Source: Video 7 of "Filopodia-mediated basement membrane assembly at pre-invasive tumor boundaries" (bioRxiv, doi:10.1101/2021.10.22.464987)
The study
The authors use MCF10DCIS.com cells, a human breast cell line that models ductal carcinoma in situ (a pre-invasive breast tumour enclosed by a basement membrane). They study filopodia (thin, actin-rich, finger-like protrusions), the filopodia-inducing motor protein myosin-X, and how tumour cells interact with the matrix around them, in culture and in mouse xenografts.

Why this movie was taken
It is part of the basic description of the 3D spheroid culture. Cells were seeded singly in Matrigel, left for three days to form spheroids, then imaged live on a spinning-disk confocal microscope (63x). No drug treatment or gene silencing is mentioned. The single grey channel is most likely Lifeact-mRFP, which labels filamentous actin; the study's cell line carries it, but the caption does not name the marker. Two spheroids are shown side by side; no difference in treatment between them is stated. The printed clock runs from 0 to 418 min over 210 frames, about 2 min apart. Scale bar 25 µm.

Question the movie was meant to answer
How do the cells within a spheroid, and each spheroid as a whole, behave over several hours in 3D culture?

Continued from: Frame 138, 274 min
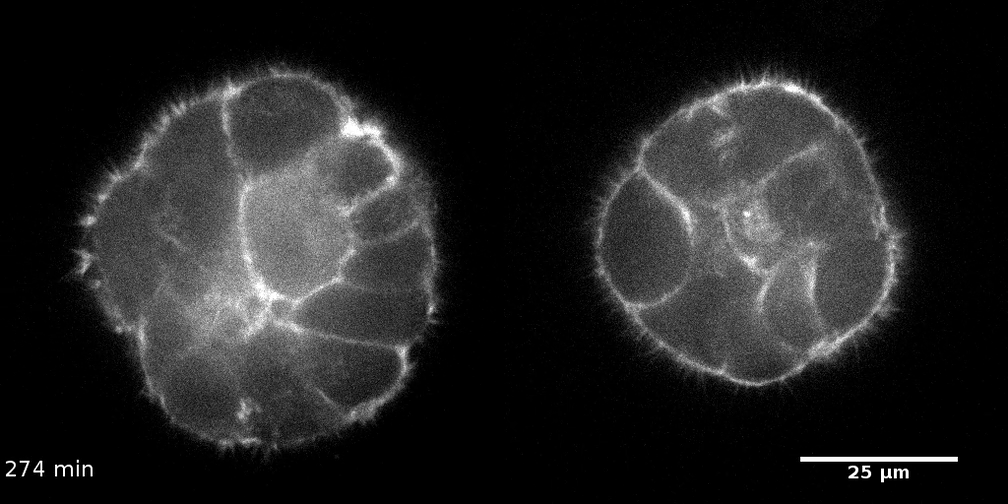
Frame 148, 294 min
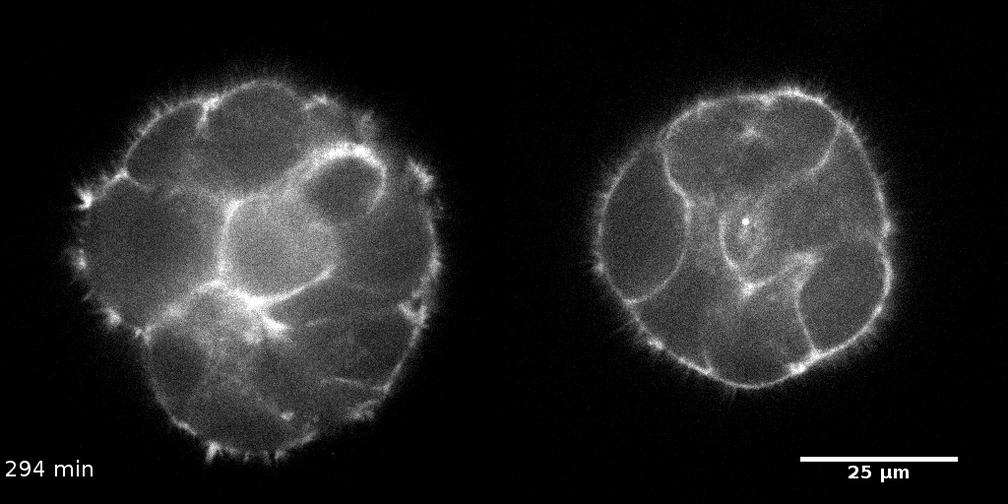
The left spheroid is moving a second small cell out of the outer layer and against its enclosed, strongly labelled cell. After about 280 min a dim, spiky neighbour spreads over the small profile's outer face; by 294 min it covers that face by roughly 5 µm. The bright corner node spreads into a thick actin crescent continuous with the labelled cell's border, while the small profile's deeper contacts thin or blur. Actomyosin contraction probably draws it inward; partial wrapping by the labelled cell or a tilt out of the section could look similar. Engulfment is not shown. The actin node beneath the labelled cell is dense again, so the easing I inferred at 274 min did not last. Contacts on the lower right rim slide roughly 13–20° counterclockwise, so arriving cells on that flank may crowd the small one inward.

On the opposite flank, a bulging dark cell becomes sharply bounded, with filopodial tufts at its rim.

In the right spheroid, the upper-left contact moves about 13–17° clockwise, mostly after 284 min, while the others advance about 2–8°. Deeper contacts turn the same way at nearly 0.5° per minute, so slow whole-spheroid rotation continues with local sliding on top.

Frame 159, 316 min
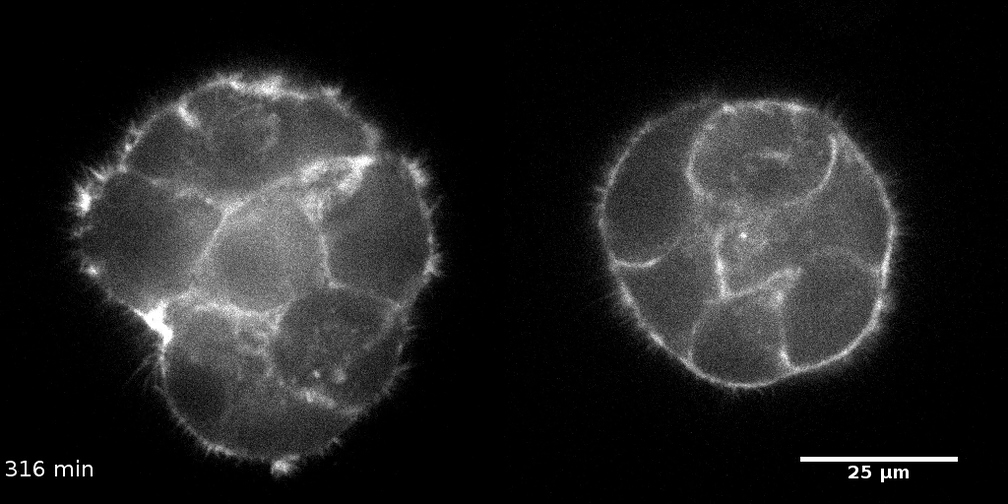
The left spheroid's labelled cell now reaches almost to the rim, while the small profile it curved around closes down. That profile shrinks from about 12 to 6 µm by 308 min and is replaced by a speckled actin patch by 316 min. Contraction of the surrounding crescent probably squeezes or displaces it, though sinking out of the section would also fit; engulfment is still not shown. The labelled cell broadens as its other contacts thin, suggesting that cortical tension eases there while actin stays concentrated at its outward tip.

On the opposite flank, actin condenses from about 304 min where the dark cell meets its lower neighbour. A notch deepens there and long filopodia extend from it, consistent with local contraction.

The right spheroid's rotation speeds up to about 0.7° per minute: most rim contacts advance 10–18° clockwise and the upper-left one nearly 30°, although the upper-right lags. A central contact's corner swings about 20° too. The bright spot now lies near the rotation centre, so its small movement is poor evidence of core lag.

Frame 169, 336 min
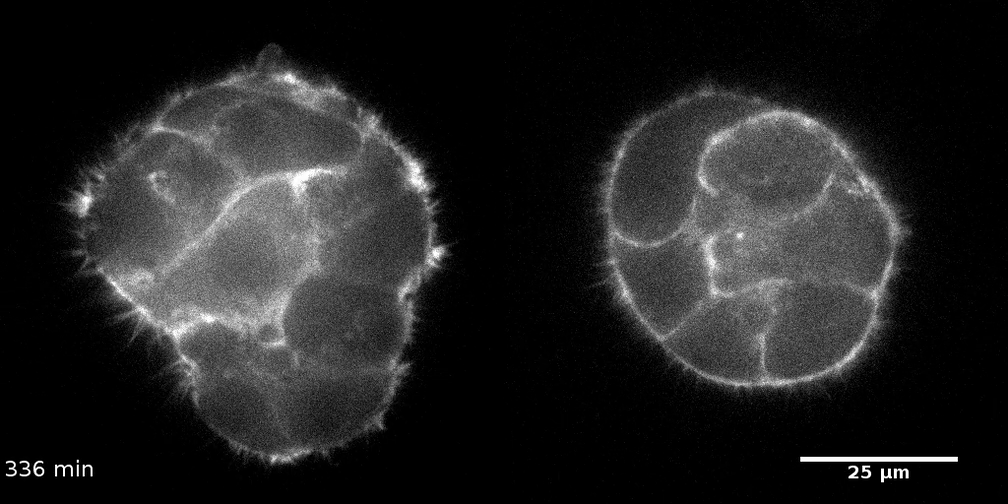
The left spheroid's labelled cell appears to switch its outward reach from one flank to the other. Its near-rim tip withdraws after about 326 min as the top cell's end rounds off and a dim neighbour fills the gap, while its speckled actin collapses into a compact node. Cortical contraction probably retracts this tip.

On the opposite flank, the dense actin in the notch disperses by about 326 min and the labelled cell broadens to the rim, exposing roughly 10 µm bearing filopodia. Contraction at that notch may therefore have involved the labelled cell's own arriving edge, not just its neighbours. The long contact above it thickens and straightens, as tension would produce, but tilt could contribute. Above it, an older contact breaks into a curled remnant while another sharpens nearer the top, suggesting neighbour exchange or movement in depth.

In the right spheroid, rim contacts advance about 10–16° clockwise, and the upper-right one catches up. Its central contacts shift less, so coupling remains loose.

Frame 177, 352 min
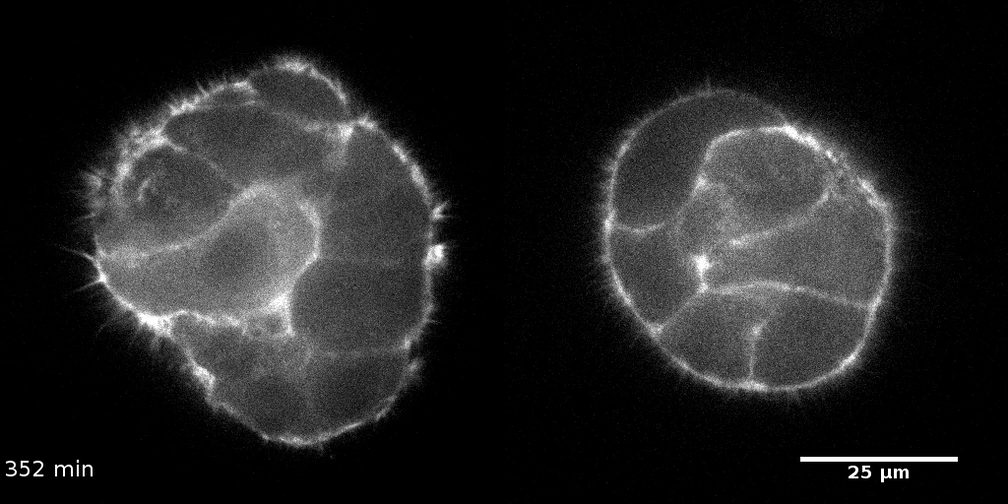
The left spheroid's labelled cell is consolidating its place in the outer layer. Its exposed face widens from about 10 to 16 µm while filopodia persist there. At its inner end, the compact actin node left by the withdrawn tip disperses by 342 min; from about 346 min actin builds along the border with its neighbours, and the end becomes a smooth bulge by 352 min. Cortical tension probably rounds this trailing end, although focus may help sharpen it. The long contact above dims, so the tension I inferred at 336 min probably eased. Opposite, the right flank's contacts slide roughly 7–20° counterclockwise, so cells there keep moving toward the top.

At the top, a dense actin patch gives way from about 342 min to a small bulging cell, probably entering the section. The upper-left cell acquires dense, speckled matrix-facing actin as its rim moves inward, consistent with contraction or a tilted surface.

The right spheroid's rotation slows: most rim contacts advance only about 3–8° clockwise in 16 minutes, although the upper-left one moves at least 12°. Centrally, a contact condenses into a compact node as an adjoining contact sharpens, consistent with contractile junction remodelling during the slow turn.

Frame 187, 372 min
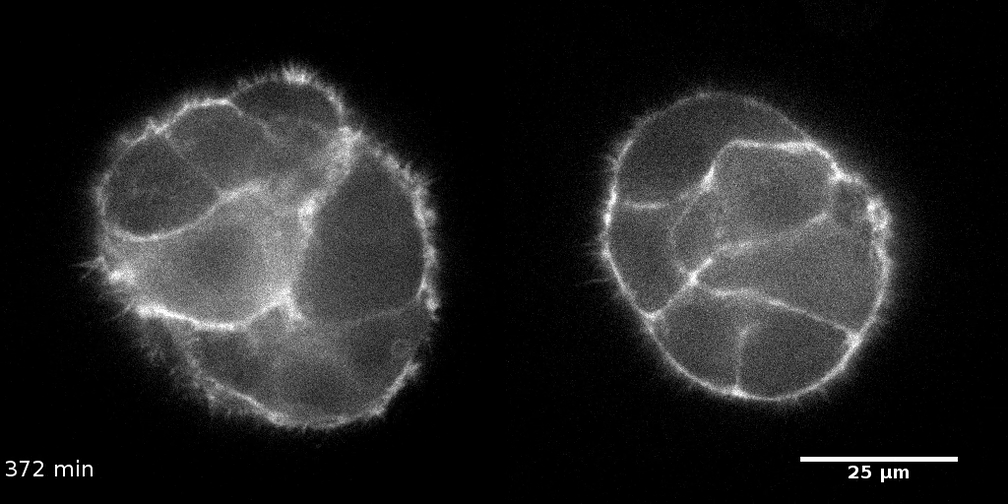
The left spheroid's labelled cell extends inward again while keeping its matrix contact, so the trailing-end rounding I inferred at 352 min did not last. Its inner cortex loses continuity from about 358 min, and by 372 min its brighter cytoplasm merges into a band leading to the notched opposite rim, beside a dense, straighter border. Renewed protrusion there could explain this, but an overlapping cell or tilt could too. Its exposed face narrows to roughly 13 µm. The upper-left cell's speckled actin clears gradually as the cell rounds into it, fitting an oblique surface leaving focus or cortical smoothing. Opposite, a faint contact disappears by about 362 min as one dark cell fills the section and the contact below slides about 8 µm counterclockwise along the rim.

In the right spheroid, most rim contacts advance about 6–15° clockwise, so rotation quickens again. The central node stretches into a dense diagonal junction joining neighbouring contacts by 366 min, supporting junction exchange. A speckled cell also bulges beside a deepening upper-right notch.

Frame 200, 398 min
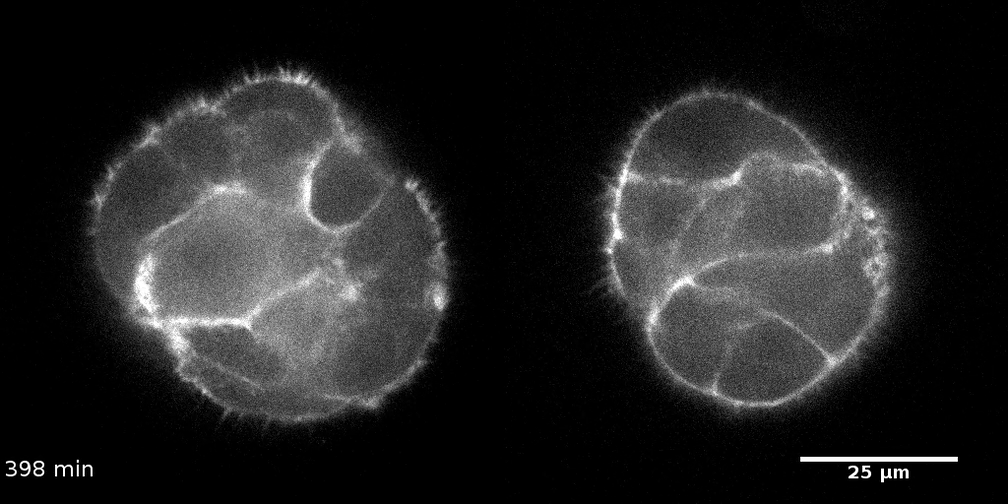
The left spheroid is enclosing its labelled cell again, so the consolidation I inferred at 352 min did not last. The face that bore filopodia on the matrix narrows from about 380 min as the upper-left neighbour slides counterclockwise along the rim. By 390 min a dense actin crescent, roughly 10 µm long, lines the retreating face, with the neighbour bulging outside it. Cortical contraction probably retracts that face while the neighbour spreads over it, though tilt could contribute.

On the opposite flank, the large dark cell gives up most of its outer face, from about 30 to 10 µm, as its lower neighbour takes over the rim. It rounds into a profile about 13 µm across, while actin concentrates on its inner border until 394 min. Local tension could drive this, but so could the cell sinking out of the section.

In the right spheroid, most rim contacts advance 9–13° clockwise, with the lower-left one lagging. The upper-right cell narrows to a speckled strip, probably compressed or leaving focus.

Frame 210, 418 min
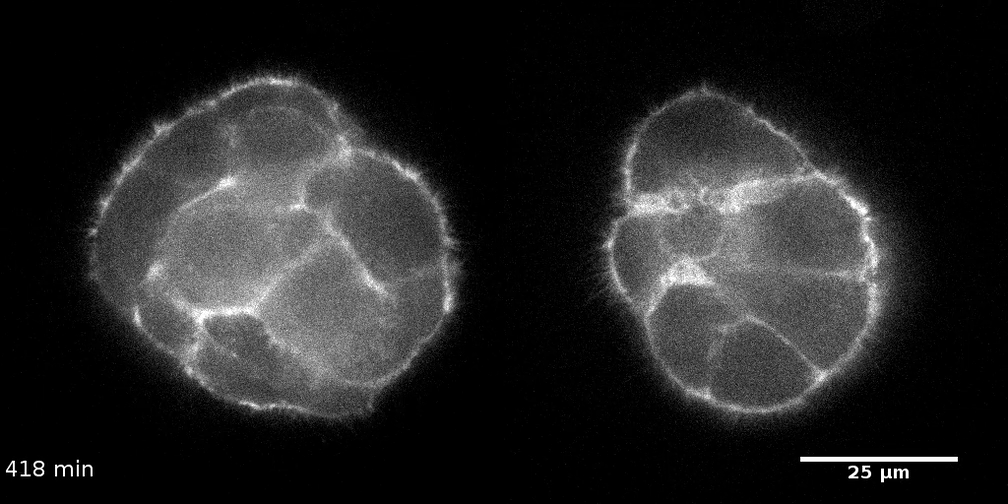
The right spheroid now displaces a cell from its own outer layer, much as the left did early on. The upper-left cell's matrix face shrinks from about 9 to 3 µm by 412 min, passing through a dense actin patch at 404–408 min, and its upper and lower neighbours then meet at an indented rim. By 418 min a rounded profile lies inside, between a speckled actin band and a node. Actomyosin constriction probably closes that face, although sinking or tilt could contribute. Lower contacts turn only a few degrees clockwise while the upper-left contact moves back, so rearrangement dominates over rotation.

In the left spheroid, the labelled cell's crescent disperses by about 408 min under its covering neighbours, again consistent with cortical relaxation. The rounded dark cell dwindles as its neighbour fills the rim, favouring exit from the section. Below the labelled cell, a second cell with similarly bright cytoplasm widens, so following brightness alone could confuse the two.

Over seven hours, both clumps stay compact while their cells keep exchanging matrix contact. The right also turns clockwise almost throughout, by well over half a revolution, and the left's lower and right rim streams counterclockwise through the second half.

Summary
Each spheroid is a cohesive clump of tumour cells whose actin cortices are probably coupled by cadherins and tensioned by myosin II, with filopodia on matrix-facing surfaces. Over 418 min both stay together while their cells keep changing neighbours and matrix contact. In the left spheroid, a strongly labelled cell loses its rim contact by about 66 min and reaches back toward the rim by 98 min, but its cytoplasm then dims and it may leave the section. Similar bright cells, perhaps the same one, are exposed at 204 min, enclosed by 254 min, exposed again by 336–352 min and covered by 398–418 min. Actin often thickens on a closing face, then thins once neighbours cover it, consistent with contraction followed by cortical relaxation. The right spheroid turns clockwise from the first frames, at about 0.7° per minute, peaking at about 1–1.2° around 66–114 min and slowing to about 0.3–0.5° around 232–294 min without stopping; one contact travels about 275° in all. The left spheroid has no whole-rim turn, but its left flank slides clockwise at about 0.5° per minute until roughly 160 min, and its lower and right rim slides counterclockwise at about 0.5–1° per minute after roughly 200 min. By 418 min the right spheroid too appears to enclose an outer cell. I saw no convincing division, death or lumen.

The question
The movie answers this partly. Cells within both spheroids are clearly dynamic: contacts, exposed surfaces and neighbours differ among 0, 98, 204, 316 and 418 min, and the intervening frames show gradual change. Each clump stays together without shedding cells or visibly invading. The right spheroid rotates collectively and almost continuously, shown by contacts around its rim advancing together from 0 min onward; only in the last 20 minutes does rearrangement outweigh turning. The left combines local remodelling with sustained sliding along its flanks. That sliding runs toward the top on both flanks, so a roll about an axis lying in the image plane might explain it. One optical section cannot separate cell exchange from tilt or movement in depth, so the labelled cell's full path remains uncertain. Matrix is unlabelled, so traction and matrix remodelling are not shown. Two spheroids cannot establish what is typical.

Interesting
1. Filopodia and dense actin concentrate where cell borders meet matrix (98, 204 and 316 min). These corners might be adhesion sites that decide which cell holds the surface. The pattern is fairly clear, the function a guess. Imaging myosin-X, integrin and matrix beads, with myosin-X depletion, would test it.

2. Dense cortex forms on faces losing the matrix, then thins under neighbours (222–254 and 390–408 min). Matrix loss may trigger contraction, and new cadherin contact may end it. I am moderately sure of the sequence and unsure of the cause. Volumetric imaging with myosin II and E-cadherin reporters, plus laser ablation or local myosin inhibition, would test it.

3. The right spheroid keeps one rotation direction for seven hours, while the left's flanks slide in opposite senses at comparable speed. Both could be collective rotations seen along different axes, the right's across the section and the left's tilted into it. Rotation is also reported in developing mammary acini (PMC4686989). I am sure of the in-plane directions, unsure of the left's axis and of the mechanism. Nuclear tracking in 3D, many spheroids and Rac or Arp2/3 inhibition would help.

